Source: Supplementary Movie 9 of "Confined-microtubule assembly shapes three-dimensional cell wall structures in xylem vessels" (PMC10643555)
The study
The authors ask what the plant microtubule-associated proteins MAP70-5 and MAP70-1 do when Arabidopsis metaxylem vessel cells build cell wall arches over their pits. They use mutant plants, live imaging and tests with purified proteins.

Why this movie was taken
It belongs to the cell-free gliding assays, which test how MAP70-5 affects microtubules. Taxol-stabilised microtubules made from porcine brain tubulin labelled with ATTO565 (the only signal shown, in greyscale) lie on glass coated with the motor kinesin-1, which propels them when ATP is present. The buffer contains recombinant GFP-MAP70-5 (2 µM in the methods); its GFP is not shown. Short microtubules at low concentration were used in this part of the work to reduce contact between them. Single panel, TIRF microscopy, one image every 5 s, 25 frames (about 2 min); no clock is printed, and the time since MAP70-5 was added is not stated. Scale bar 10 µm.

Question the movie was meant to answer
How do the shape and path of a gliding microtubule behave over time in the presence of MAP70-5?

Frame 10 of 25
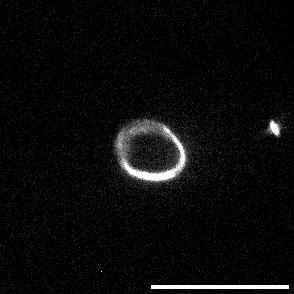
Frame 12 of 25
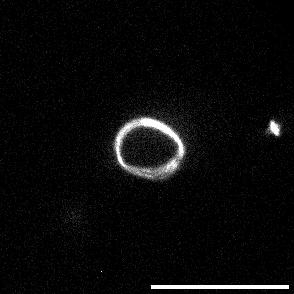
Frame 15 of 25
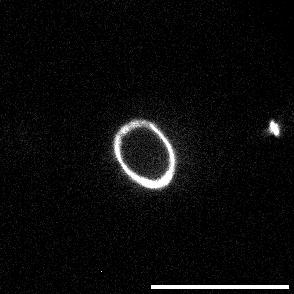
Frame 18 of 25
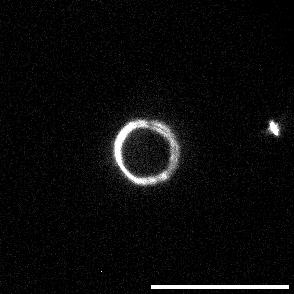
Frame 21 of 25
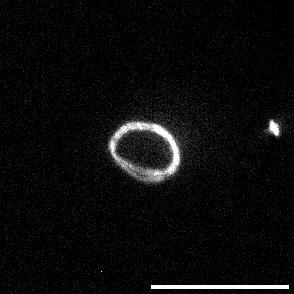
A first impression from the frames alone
Both laps of the coil seem to lose the surface together, suggesting the layers are mechanically coupled. Seen: in frames 10 and 24 the loose arc dims and broadens to about 1 µm with no sharp single-filament line left inside it, so neither layer there looks firmly held. Inference: the two layers at one angle are parts of the same microtubule about one lap (13 µm) apart along its contour. If each were held independently by kinesins, one should often stay sharp while the other fluctuates. Because the loose arc travels round with the lattice, a fixed motor-poor patch cannot easily explain joint release. Coupling between laps, possibly by MAP70-5, would. In frames 18, 20 and 21 separate strands appear, so any coupling is discontinuous or reversible. This is a more specific sign of cohesion than the ring merely staying closed.

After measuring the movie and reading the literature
One stretch of a microtubule coil keeps loosening
In the one coil filmed, the same stretch of a motor-driven microtubule coil loosened in 8 of 17 frames and tightened again, but the images cannot show whether its layers let go together or whether the plant protein MAP70-5 links them.

The coupling claim needs three tests that these movies cannot give: whether the two laps move together, where MAP70-5 sits, and how a comparable coil behaves without MAP70-5. I therefore keep the loosening and leave its cause open.

A microtubule of roughly 30 µm winds into a 13 µm loop of just over two laps, circulating on kinesin-1. In 8 of 17 closed-ring frames one arc is wide and dim: 0.68-0.82 µm, against about 0.45 µm at the same place in the nine tight frames. A debris spot keeps the same size in both sets, so the change is not focus.

I aligned the frames by the coil's own brightness pattern, which turns 75.5 degrees every 5 s. In all 8 loose frames the arc then falls at 275-322 degrees, a clustering never reached in 20,000 random draws, while on the glass it is spread all round. The loose stretch thus belongs to the filament. This is one coil, and the eight frames are repeats within it.

The claim that both layers blur with no sharp line left is only partly borne out. With fits penalised for complexity, 10 of 24 bins in the loose arc are one broad blob, 6 keep a sharp strand within a band, 1 is clearly two strands and 7 are undecided. I first read the arc as two laps splaying apart. That did not survive: clear two-strand bins are no commoner in loose frames (1 of 24) than in tight ones (5 of 27), and the fitted separations are near the resolution limit.

Much of the dimming is sideways spreading, but not certainly all. Local light is 81-104% of its tight value, yet the whole ring loses about 9% in loose frames. Some lifting is possible.

Even where both laps blur, coupling does not follow. Two unlinked laps lying over one weakly held stretch would look the same, and a lone filament here also blurs where its end is free. Nor is coupling excluded. The other measurable MAP70-5 ring (Movie 8) has no such arc, only brief splits in 2 of 68 frames, and no measurable control coil was found in sampled frames of Movies 5 and 7.

The paper shows this coil only until it closes (Fig. 6h); Supplementary Fig. 6 shows dense fields. Kinesins are already known to bind and unbind along gliding microtubules (PMC6510761). What remains new is one example of a loose site that travels with the filament. Why that site is weak is untested; a lattice defect, tip-related bending stress and local protein decoration are all possible (inference).

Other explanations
(a) Laps coupled, possibly by MAP70-5, released together: about 15%. For: 10 of 24 bins are one broad blob without a sharp line; the paper shows crosslinking in a separate assay. Against: 7 of 24 bins keep at least one sharp strand; two uncoupled laps at a shared weak site would also both blur; the other MAP70-5 ring does not do it. Not refuted, not tested.
(b) Coil geometry: bending stress near the leading or trailing tip pushes the laps sideways: about 20%. For: fixed position just behind the bright overlap; about 2.3-2.4 laps (inferred). Against: tips are not marked after closure; only one coil.
(c) Focus, display or exposure artefact alone: below 5%. One material arc changes and debris size does not. Exposure time for the gliding movies was not found, so blur and true width cannot be separated.

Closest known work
Nearest opened: PMC6510761. Same: parts of a gliding microtubule are held or not held as kinesins bind and unbind. Differs: uncoiled filaments, no MAP, vertical displacement, minima stay with motors on the glass; here the loose site stays with the filament. Left as new: one example of a lattice-fixed loose arc in a closed multi-lap coil. PMC10643555 (opened): same coil and crosslinking, no arc analysis. PMC11483626 (opened): tracking self-crossing microtubules in clamped dynein assays, no closed multi-lap coil. Abstract only: PMC9719553 (breaking after pinning), PMC4657045 (kinesin density and buckling). 8 searches gave no paper on layer cohesion in a single-microtubule coil; they covered openly licensed titles and abstracts only.

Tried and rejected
My first conclusion, that the laps usually spread apart into two lines, was withdrawn: it failed the count (1 of 24) and the tight-frame comparison. Pairwise speed jumps at frames 9-10 and 23-24 (132 and 124 deg) vanished on template alignment and were treated as matching errors. Strand counting by peak brightness was rejected because single-filament amplitude spans 72-173 (5-95%). A noise-free simulation was replaced by one with measured noise. Unpenalised three-model fits favoured sharp-plus-band in 26, band in 15 and two strands in 11 of 52 overlapping windows; these overstate sharp strands because the models differ in parameter number. Two scripts failed in whole or part.

